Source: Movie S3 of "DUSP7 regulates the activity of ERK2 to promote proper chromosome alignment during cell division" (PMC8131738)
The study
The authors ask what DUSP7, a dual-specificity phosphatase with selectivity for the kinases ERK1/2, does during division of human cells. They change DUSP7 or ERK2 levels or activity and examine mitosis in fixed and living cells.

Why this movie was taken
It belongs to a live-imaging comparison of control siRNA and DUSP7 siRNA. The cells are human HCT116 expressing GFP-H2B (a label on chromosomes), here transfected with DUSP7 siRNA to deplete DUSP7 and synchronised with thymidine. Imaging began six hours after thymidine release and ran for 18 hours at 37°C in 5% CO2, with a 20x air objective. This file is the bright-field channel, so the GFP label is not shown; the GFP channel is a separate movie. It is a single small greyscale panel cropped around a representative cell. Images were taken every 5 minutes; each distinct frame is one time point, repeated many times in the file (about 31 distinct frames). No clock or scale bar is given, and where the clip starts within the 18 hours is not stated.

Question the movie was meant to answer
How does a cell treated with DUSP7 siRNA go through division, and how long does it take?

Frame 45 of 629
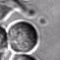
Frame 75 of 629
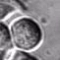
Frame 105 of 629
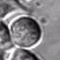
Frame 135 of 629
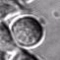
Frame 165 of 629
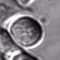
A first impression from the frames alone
The cell holds a tense, near-constant sphere for about 90 minutes, so the slowness lies before anaphase rather than in rounding. Frames show a near-circular outline of steady diameter from 10 to 95 minutes; the outline recovers each time a neighbour presses and withdraws. The companion H2B movie, as recorded in the notes, shows an open chromosome rosette for much of this time, while the control cell had separated its chromosomes by 35 minutes. It is known that rounding is sustained while CDK1 is active and that unaligned kinetochores keep the checkpoint on. Inference: cortical rounding works normally in this DUSP7 siRNA-treated cell and chromosome gathering is the slow step. One cell cannot assign this to DUSP7 loss.

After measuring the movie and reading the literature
Cell stays round while chromosomes gather slowly
In the one DUSP7-depleted cell filmed, the body is already round at the start and keeps a steady size, though dented by a neighbour, for about 95 minutes before its chromosomes separate, and most of the delay seems to come while they gather, as the source paper already suggests.

What cannot be tested comes first. One DUSP7 siRNA cell and one control cell were filmed. There is no rescue movie, spindle label, depth, checkpoint marker or force measurement. The cell is already round in the first frame, with a smooth nucleus, so how well it rounds up is not shown. Nothing here ties the delay to DUSP7.

What is seen is a body of steady size. Over 18 time points from 10 to 95 minutes the diameter is 30.4 pixels with a spread of 0.26 and almost no trend, the same as the control before anaphase. The tracing detects the control's elongation at division.

Three measurements go against a "tense sphere that recovers". The outline is two to six percent off a circle at every time point, against about one percent in the control. The neighbour-facing side is flattened in 18 of 18 time points, by half a pixel or more in 12. From 85 to 95 minutes the cell lengthens along its neighbour.

The chromosomes place most of the delay before the plate, with caution. A spiky rosette lasts to about 50 minutes and smooths partly at 55-60; stray chromatin is seen by eye at 65-80; a bar appears at 80, a ring at 85-90 and two masses at 100. The control shows its bar at 20 and separates at 35. If the bar marks the plate, the time before it is about four times longer, and the time after it is 20-25 against 15 minutes. But bar and ring are probably one plate seen from two sides, so an earlier plate could pass for a rosette. The outline measure does not settle this, because the control's bar scores as low as a rosette. A second, automated measure of stray chromatin failed on the control and was dropped.

The source paper prints this cell (Fig. 2J), reports 54 against 38 minutes from condensation to segregation in 90 cells per condition, and links slowness to misalignment. HCT116 cells also show more metaphase defects in Fig. S4. It does not split the time or discuss shape in the passages read. At 100 minutes this cell is a slow example, and two control cells are near 105. Constant rounding force until anaphase is established, as is a role for ERK in mitotic shape.

The finding is an ordinary one: roundness kept during a delay the paper already assigns to alignment. Timing the stages in the existing 90 cells per condition would test it.

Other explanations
1. View angle: the spindle points at the camera, so a plate formed earlier looks like a rosette. About 25% as the main account of plate timing. For: bar at 80 min becomes ring at 85 min; Otsu area overlaps between rosette (195-266 px) and ring (235-264 px); solidity uncalibrated. Against: stray chromatin at 65-80 min, smoother outline later. Total delay unaffected.
2. Transient multipolar spindle, compatible with slow gathering: about 15%. For: three-lobed chromatin at 10-15 min; paper reports multipolar and unfocused spindles in defective siDUSP7 cells. Untested: no spindle label.
3. Neighbour confinement causing the delay: about 10%. For: dented cell is slow, free control is fast. Against: projected diameter matches the control. Height unmeasured.
4. A slow cell unrelated to DUSP7: cannot be excluded. Two control points in Fig. 2K lie near 105 min, and in HCT116 the siRNA leaves roughly 45% of DUSP7 mRNA on average (read by eye from Fig. S4J).
5. Imaging artefact: unlikely. Summed GFP stable at 33.7k-35.4k.
Rivals 1-4 can hold together, so percentages do not sum to 100.

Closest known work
Nearest: PMC8131738, the source (opened). Same cell, same delay, attributed to alignment. Left as new: only a shape measurement and a rough split of one cell's time.
PMC6395754 (passages opened): rounding force rises at prometaphase, stays constant in metaphase, falls at anaphase; CDK1 phosphorylation of DIAPH1 keeps it constant. Same principle measured by AFM in HeLa; no DUSP7 seen.
PMC7063569 (passages opened): Ras-MEK-ERK controls mitotic shape in MCF10A; MEK or ERK inhibition lengthens metaphase cells; stiff confinement prolongs mitosis. DUSP7 not seen in passages read.
PMC2719800 (passages opened): HCT116 rounding to anaphase onset 23.29 +/- 6.34 min, N = 135; multipolar prometaphases become bipolar. Different start point and treatment.
PMC7614879, PMC5668354: abstract openings only.

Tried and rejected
Otsu chromatin area as plate marker: ring and rosette overlap. Outline solidity: stable across thresholds in this cell, but the control's bar scores as low as a rosette, so it supports only weakly. Automated stray-chromatin fraction: failed on the control's thin bar, discarded. Smoothest outline setting: fails on the control's anaphase cell, not relied on. Rounding speed: not filmed. Spindle-tilt literature search: no direct match.

